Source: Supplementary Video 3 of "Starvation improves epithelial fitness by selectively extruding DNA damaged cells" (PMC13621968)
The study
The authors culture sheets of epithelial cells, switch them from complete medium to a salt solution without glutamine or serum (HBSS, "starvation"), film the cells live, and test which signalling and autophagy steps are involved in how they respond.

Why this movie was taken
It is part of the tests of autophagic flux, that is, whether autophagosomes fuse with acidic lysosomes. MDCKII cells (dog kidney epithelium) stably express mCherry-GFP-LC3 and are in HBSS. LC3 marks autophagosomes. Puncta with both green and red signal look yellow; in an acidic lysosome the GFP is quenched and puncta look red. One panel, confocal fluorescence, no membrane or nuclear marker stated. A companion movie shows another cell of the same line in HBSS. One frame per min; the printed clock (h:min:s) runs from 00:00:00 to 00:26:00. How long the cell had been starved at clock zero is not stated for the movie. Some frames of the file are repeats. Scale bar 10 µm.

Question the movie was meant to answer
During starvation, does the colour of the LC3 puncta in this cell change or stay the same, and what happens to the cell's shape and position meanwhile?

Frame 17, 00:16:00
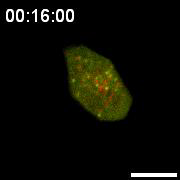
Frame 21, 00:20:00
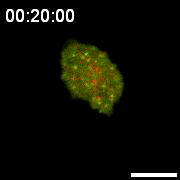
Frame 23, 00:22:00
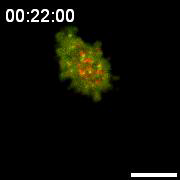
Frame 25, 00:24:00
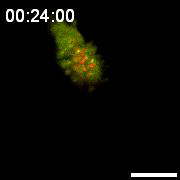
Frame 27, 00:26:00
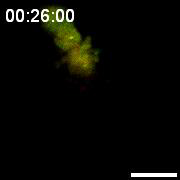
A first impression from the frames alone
The cell slides about one cell half-length sideways with a smooth front, a waist and a blebbing rear, a shape closer to squeezing under, over or into a neighbour than to simple upward expulsion. Seen: blebs surround the cell at 21 min; from 23 min the leading end is a smooth lobe while blebs stay at the rear, a waist lies between them at 25-26 min, and both halves advance together. By 26 min the cell lies about 10 µm from its start (earlier notes). Established: an extruding cell is usually pictured as leaving roughly perpendicular to the sheet, and cell-in-cell invasion (entosis) is driven by actomyosin at the rear of the invading cell, with blebbing reported. Inference: the waist could be a constriction where the cell passes between, beneath, above or into an unlabelled neighbour. Apical extrusion with tilting, apoptosis and passive pushing remain possible.

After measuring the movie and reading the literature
Starved cell shifts sideways while leaving its sheet
In one filmed starved kidney cell (1 of 1 in this movie, with no second case in five companion movies), the cell blebs, shifts sideways by about half its length in seven minutes and later looks pinched, which fits ordinary expulsion of a leaning cell and does not show entry into a neighbour.

The tests that would decide the meaning cannot be run here: there is no z-stack, no neighbour membrane marker and no myosin or caspase label. What follows concerns one cell.

The cell is quiet for about 18 minutes, then changes within a few. Its outline is smooth at 19 min and covered in blebs by 21-22 min. By 26 min the visible section has moved about 9 µm toward its narrow end, half the cell's length. Both ends move by roughly 10 µm, so the rear is not simply retracting. The leading part is smoother than the rear, where the blebs stay. This part of the first reader's observation stands.

The waist needs correcting. At 25-26 min the width profile is a step from broad rear to narrow lobe. But the file runs to 35 min. A two-sided waist appears at 27 min, is shallow at 28-30 min, and is clear at 31-35 min. Its position varies by about 1.7 µm within my search window. It widens before it narrows to about 4 µm, so it is not a steadily closing ring. Visible area beyond it about doubles by 31 min and then falls by a fifth; the area behind falls, and the rear stalls. Total visible signal drops by more than half and partly recovers, so passage of material through the waist is an inference: the lobe is clipped, and could be coming into focus.

I favour ordinary extrusion of a leaning cell, about 60%. The authors caption the cell as extruding and say extruded cells can stay on the surface. By eye the rear blurs while the lobe stays sharp, but the contrast measure does not bear this out. In a movie with a membrane dye, an extruding cell ends as a round body a few µm from its site beside a remnant.

Passage between or under neighbours, or entosis, could look similar in one plane. Starvation can induce entosis, and entosing cells bleb and polarise. No host or vacuole is seen, yet unlabelled neighbours mean these are not excluded. Breakup of a dying cell also remains.

None of five companion movies shows a second case, though those with extrusions are filmed too slowly to test it fairly. The non-extruding cell of the same line shows no blebbing and little shift. The paper reports the extrusion; I found no mention of this geometry, and could view no figure. What is left as new is a description of shape in one cell.

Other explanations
1. Squeezing between or beneath neighbours, about 14%. For: nearly fixed waist, lobe enlarges beyond it, blebs stay behind. Against: no neighbour membrane visible; 0 of 5 movies give an example.
2. Entosis, about 8%. For: glucose or total starvation induces entosis; invading cells bleb and have a polarised rear. Against: a check places it in long-term starvation; no host or vacuole visible; the rear ball is still outside the lobe at 35 min. Not excluded, as neighbours are unlabelled.
3. Giant bleb or breakup of a dying cell, about 14%. For: blebs over the whole surface, separate balls at frames 29-36; blebbing is typical of apoptotic extrusion. Against: both ends move; most starvation extrusions are caspase-3 negative, which does not settle this cell.
4. Drift, refocus or a second labelled cell in the clock-covered corner, about 4%. Drift cannot change shape; refocus could explain lobe growth after 28 min but not the blebbing; a second cell is not fully excluded.

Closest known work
Nearest: PMC13621968 (opened): the same cell, reported as extruding. Left as new: only the description of its sideways shift, front-rear bleb difference and later waist.
PMC6224566 (opened, passages): a junctional ring constricts a vSrc cell in zebrafish and separates apical from basal parts. Same: constriction in an extruding cell. Differs: ring parallel to the sheet, oncogenic, mitosis-linked.
PMC7349681 (opened, passages): review of neighbours compressing or crawling under an extruding cell, with blebbing in apoptosis. Same kind; no sideways exit in the passages read.
PMC4091095 (opened, passages): entotic MCF10A cells bleb and form an actin-rich rear. Differs: no matrix adhesion, no monolayer.
PMC5601622 (opened): starvation induces entosis. Same trigger, different outcome.
PMC5505699 (search opening only): mitotic entosis in adherent cells.

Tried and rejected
Drift as whole cause. Repeated frames. A clear two-sided waist at 25-26 min. Steady tightening of the waist, which I first stated and now withdraw. Lobe roughness after frame 27, spoiled by clipping. The dim red haze as a fixed landmark: it follows the rear edge, S about -1 to -26. Summed signal as cell mass: not conserved and clipped. Fine contrast as proof of defocus: inconclusive. First waist script failed and was corrected.

